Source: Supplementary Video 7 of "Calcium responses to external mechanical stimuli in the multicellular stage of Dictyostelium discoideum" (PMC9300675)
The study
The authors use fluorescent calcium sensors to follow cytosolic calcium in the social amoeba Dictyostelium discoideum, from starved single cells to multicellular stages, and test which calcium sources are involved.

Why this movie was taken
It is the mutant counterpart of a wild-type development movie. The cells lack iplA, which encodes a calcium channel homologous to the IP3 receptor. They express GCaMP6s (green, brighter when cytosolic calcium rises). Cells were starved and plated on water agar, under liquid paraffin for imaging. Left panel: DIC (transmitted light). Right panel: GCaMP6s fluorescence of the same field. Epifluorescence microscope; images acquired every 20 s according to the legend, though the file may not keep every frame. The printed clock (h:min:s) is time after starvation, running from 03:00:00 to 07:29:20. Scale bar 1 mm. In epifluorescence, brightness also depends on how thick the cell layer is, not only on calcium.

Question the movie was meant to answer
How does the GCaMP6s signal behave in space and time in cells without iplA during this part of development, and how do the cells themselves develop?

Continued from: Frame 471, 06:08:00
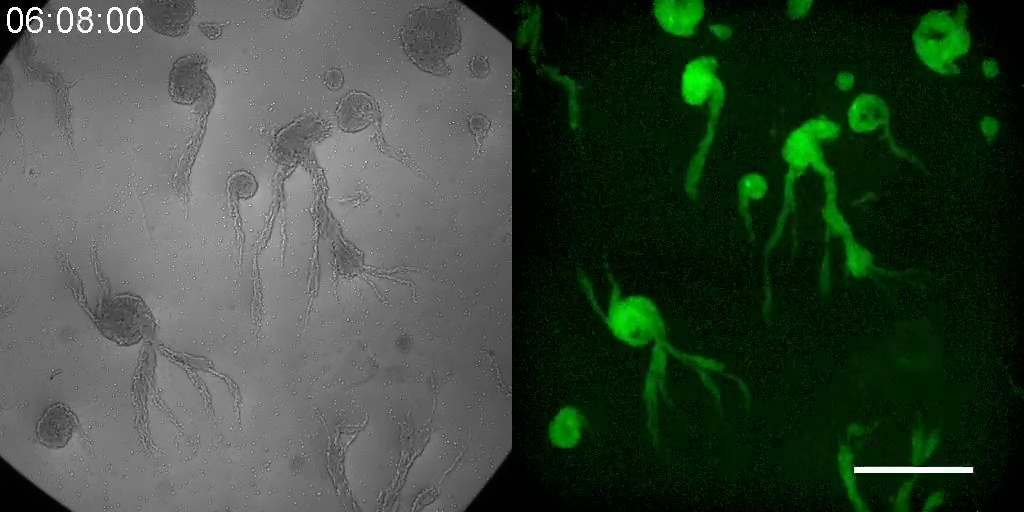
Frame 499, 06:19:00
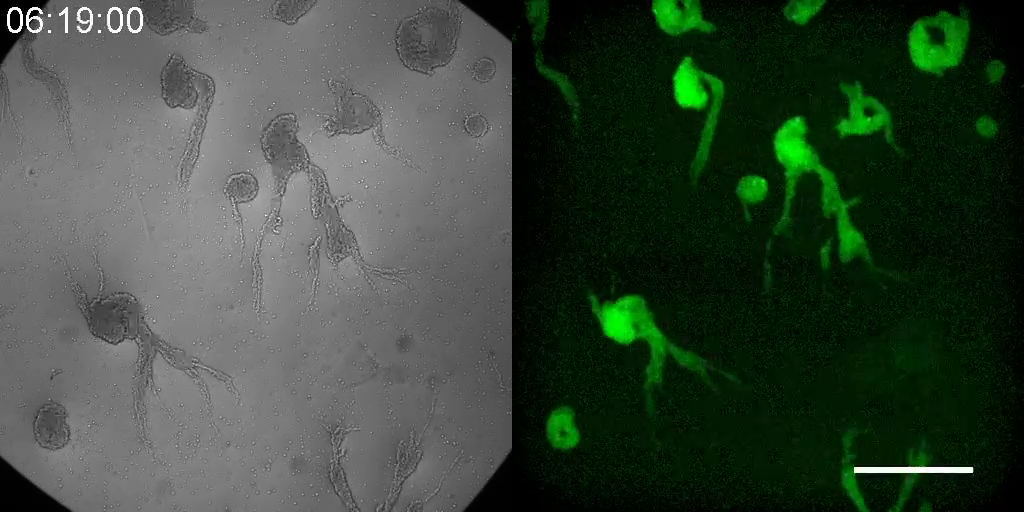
The iplA-null amoebae keep exchanging cells between aggregates while their mounds reshape. The hooked tip of the fused middle mass pinches into a bead by about 06:12; the bead crosses the gap and joins the right-hand mound by about 06:16, while the middle mass rounds up. A small clump above that mound also loosens, extends arms and merges with it. The mound's cAMP probably now outcompetes local cohesion. The streak I thought had been released is also recaptured, ending against the cord leading to the branch node. Streams are running out of cells: the middle mass's left stream breaks, leaving a stranded lower piece, and others thin. The upper-left stream bends away from its mound and encloses a gap.

The dim middles in the right-hand and upper-right mounds become sharp, nearly dark holes, and the small lower-left mound gains one. These mounds turn slowly, at roughly 1 to 2 degrees per minute in DIC, so cells circling a thin or cleared core explain the holes better than lowered calcium does. GCaMP6s otherwise tracks tissue thickness, with no travelling wave.

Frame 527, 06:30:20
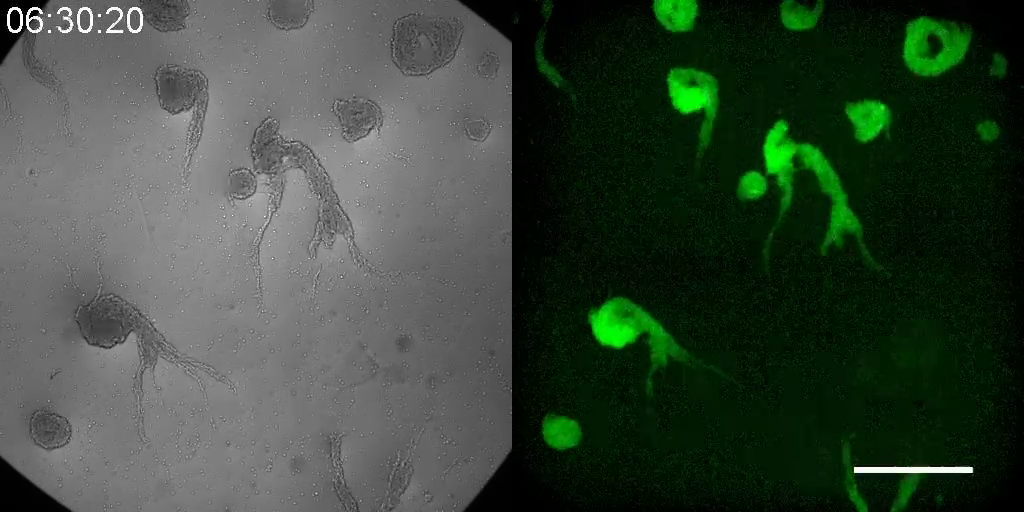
The iplA-null amoebae fill some ring-shaped aggregates while one mound wraps its stream into a new ring, and the middle mass changes shape rather than rounding up further. Holes close in the small lower-left mound by about 06:28 and in the right-hand mound by 06:30, as the latter draws in its arms; the upper-right ring stays open. The upper-left stream folds around its mound, and the gap between them is trapped as a small hole by about 06:26. Most mounds keep turning at about 2 degrees per minute, the upper-right one opposite to the others, so circling cells are being wound inward, with adhesion packing them. A local calcium rise could add signal but need not be invoked.

The middle mass narrows from about 06:24 and notches away from its right cord, which thickens and arches. Cells may be redistributing between mass and cord, perhaps toward the branch node, which has absorbed the nearby streak. Correcting my last note, the left stream is continuous again, so its lower piece was not stranded for good. The small round mound beside it takes in its tail and now nearly touches the mass.

GCaMP6s follows these rearrangements, with no travelling band.

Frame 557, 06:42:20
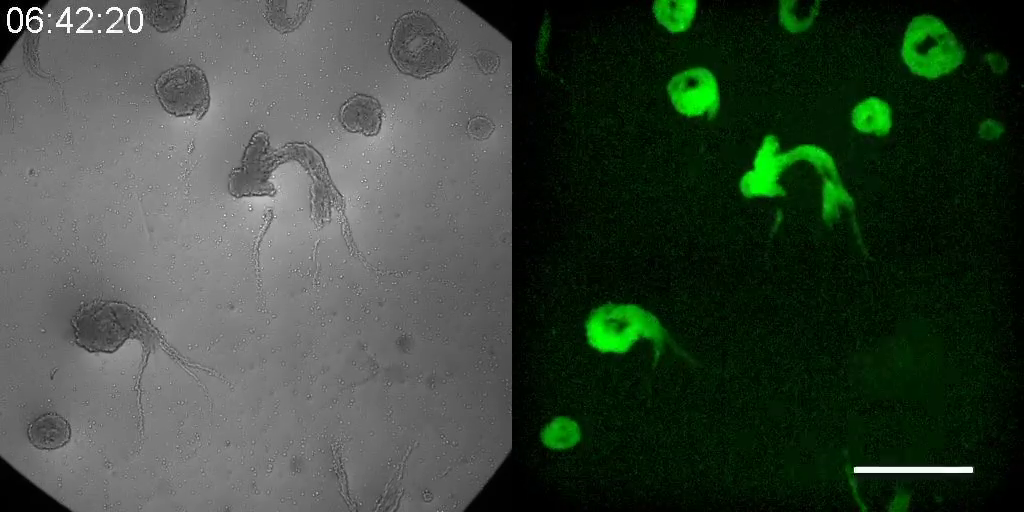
The iplA-null amoebae keep merging and reeling in their streams. The small round mound touches the middle mass at about 06:34 and loses its separate outline by 06:40; the mass itself shifts about 0.1 mm toward it, so the attraction is probably mutual, through cAMP, with adhesion completing fusion. The left stream breaks from the mass at about 06:36. Its upper stub is absorbed, while the detached lower file dwindles, so its reconnection did not last. The upper-left mound takes in almost its whole 0.6 mm stream. The right cord remains joined and arched, feeding the mass.

The mounds are turning, at about 1 to 3 degrees per minute, with the upper-right one opposite to the rest. In the upper-left mound the turning winds the stream around, and the gap they trapped rounds into a central hole by about 06:40. The large lower-left mound opens a dim centre from about 06:36, and the right-hand mound begins to regain a faint one. Circling cells explain these openings; DIC still shows cells in the lower-left centre, so a thinner layer is likelier than lowered calcium. No GCaMP6s band travels along cords.

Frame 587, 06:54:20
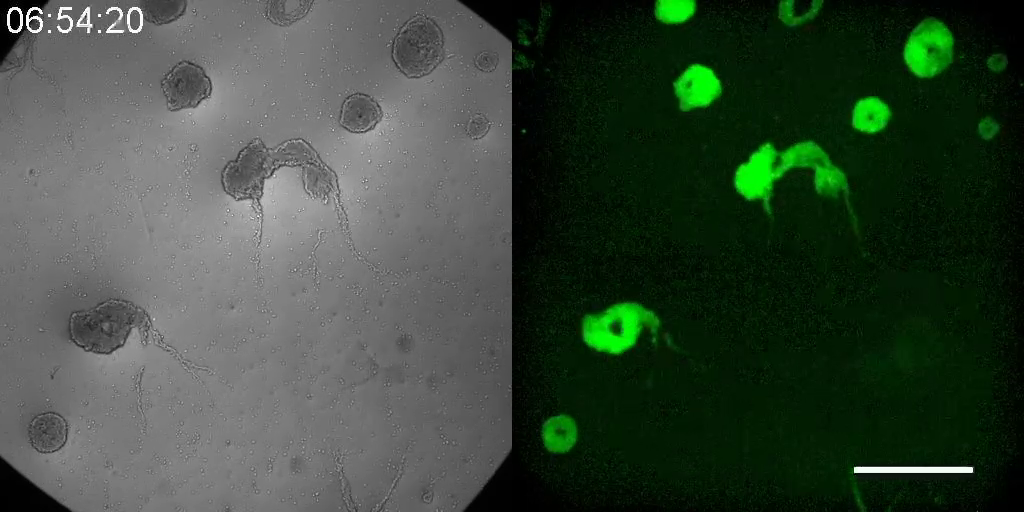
The iplA-null amoebae keep compacting into mounds. The middle mass absorbs the projecting lobe left by its last fusion and becomes stouter and rounder. The detached left file, which I had described as dwindling, climbs and reconnects between about 06:50 and 06:54, so its cells could still move toward the mass, probably up a cAMP gradient. On the right, the branch node rounds into a knob while the arch dims and its link to the mass narrows; cells may be draining both ways, with the node competing as a local centre. The large lower-left mound's downward branch separates.

Openings keep reshaping in the turning mounds: the upper-right hole shrinks, and the upper-left one shifts toward the margin and nearly fills by 06:54. The large lower-left hole sharpens, and dim centres appear in the right-hand and small lower-left mounds. Differing, gradual changes fit circling cells packing and unpacking better than a shared calcium pulse. GCaMP6s shows no band along streams and no regular pulse within mounds, though clipped, very bright parts could hide one.

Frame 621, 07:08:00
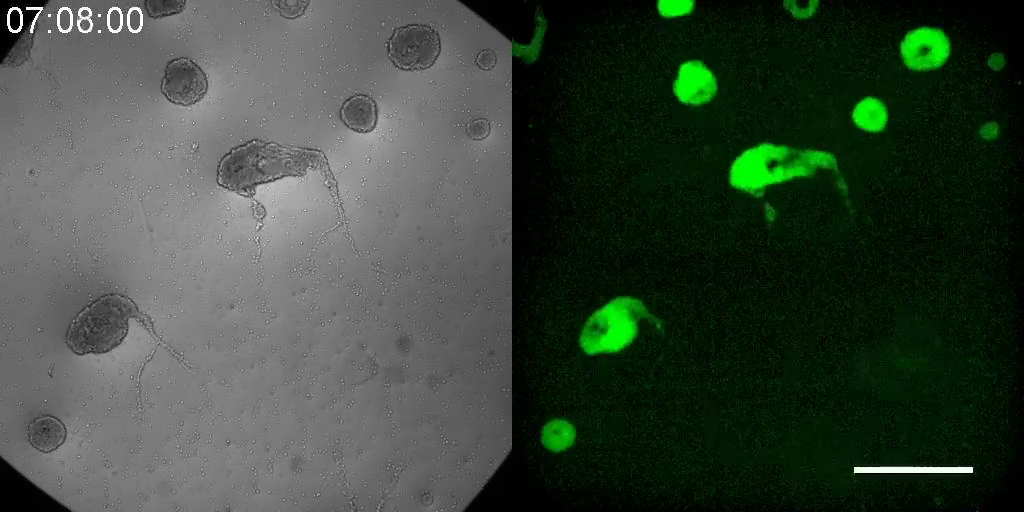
The iplA-null amoebae pull the middle aggregate back together, so the branch node did not win as the rival centre I suggested. From about 06:58 the arch flattens and thickens against the mass, and the knob merges into it. By 07:08 they form one tapered body with a single trailing stream, probably drawn in by the mass's stronger cAMP signal and cell adhesion. The gap between arch and mass is enclosed as a small hole, so here the dim spot begins as cell-free space, not lowered calcium.

The reconnected left file bunches into a bead from about 07:01, and its neck thins almost to breaking by 07:08. The large lower-left mound smooths into an ovoid; its hole partly fills while a dim patch appears nearer the opposite side, and its separated branch rejoins the stream. The right-hand mound fills and the small lower-left one nearly does, while the upper-right hole reopens.

GCaMP6s follows these shapes, with no travelling band or regular pulse; near-saturated mounds could still hide small ones.

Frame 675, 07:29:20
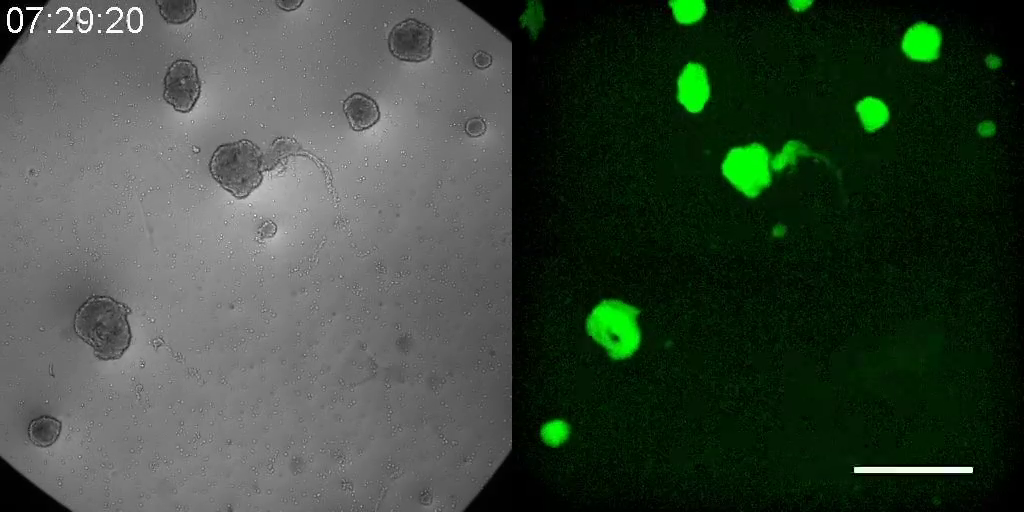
The iplA-null amoebae end the movie mostly as compact, slowly turning mounds, with their streams nearly used up. Their middle aggregate splits again, so the single tapered body I described was temporary. Its enclosed hole opens into a notch by about 07:19 as the arch pulls thin, and the lower lobe then retracts into the mass. By 07:29 the mass is rounded, with the arch only narrowly abutting it, probably because cohesion within each piece outweighed the link between them. The bead below detaches by 07:11 and rounds up slightly farther away, so this group was not recaptured.

The large lower-left mound takes in most of its stream by about 07:22, leaving a few cells behind. Its hole shifts and shrinks, while the upper-right ring all but fills by 07:22. GCaMP6s brightens as several mounds become smaller and darker in DIC, best explained by thickening, although a sustained calcium rise is possible and near-saturated signal could hide pulses. Overall, cells without iplA signal in waves of movement, stream and form turning mounds, with no calcium wave of wild-type size at any stage.

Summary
Starved Dictyostelium cells, in wild-type work, relay cAMP pulses, crawl toward the source, adhere into streams and build mounds; each pulse normally also raises cytosolic calcium. These iplA-null cells stay an even, dim layer from 03:00 to at least 03:45. Small clusters emerge from about 03:52 to 04:20. From about 04:00, and strongly from 04:20 to 05:00, DIC shows bands of faster cell movement spreading outward from the upper centres every four to five minutes at 0.3 to 0.4 mm per minute. Such bands are known to follow cAMP waves (PMC6478855), so relay is probably intact, though cAMP is not imaged. Branching streams reach about 1 mm by 04:54 and take over most of the lawn by 05:19. They then thicken and shorten, while centres split, fuse and exchange cells from 05:34 to 07:08. By 07:29 most cells sit in compact, slowly turning mounds without evident tips. GCaMP6s rises where cells pile up and falls where they leave, so thickness explains most of the change. Whole-field steps in brightness (03:07, 03:45) look like recording changes. The broad early patch persists on bare agar, so it is probably background or debris.

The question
Largely answered. GCaMP6s shows no field-wide wave before aggregation and no band along streams. In the wild-type movie, taken the same way, waves are clear from 03:20, and streams and mounds swing by about 8 to 9 percent every three to four minutes near 05:30; the mutant varies by about 3 percent without shared rhythm. During the movement waves, mutant GCaMP6s changes in step by only about 0.2 percent or less, against 2 to 3 percent in wild type. IplA is therefore needed for normal calcium waves, but not for periodic movement waves, streaming or mounds. Aggregation is not obviously late: both movies show streams by about 04:55. Another study found iplA-null cells delayed by 1 to 2 h, with breaking streams (PMC555532), so one field of each cannot settle timing. Weak responses, and pulses inside saturated mounds, could be missed, and this movie does not itself show that the sensor can respond in these cells.

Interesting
First, movement waves run without matching calcium waves. I am confident of the bands and their outward direction; that cAMP drives them is inferred. Imaging a cAMP reporter together with a calcium sensor in both strains would test it.

Second, mounds turn at about 1 to 4 degrees per minute, one opposite to the rest, while central holes open and close. One hole forms when a stream wraps around its mound (06:16 to 06:40). Turning is measured from tissue texture; a rotating cAMP wave as its cause is a guess. Tracking sparsely labelled cells with a cAMP reporter would test it.

Third, aggregates repeatedly bridge, split, fuse and recapture groups, notably the middle mass from 05:34 to 07:29. Wild-type streams also break up and a ring-shaped mound appears there, so neither is clearly mutant-specific. Compare split and fusion rates with wild type and rescued cells, and measure adhesion.

Fourth, compact mounds end much brighter than streams. Thickening is likeliest; sustained calcium entry independent of IplA is possible, with low confidence. Ratiometric imaging with a calcium-insensitive reference, at shorter exposure, plus external calcium chelation, would separate them.

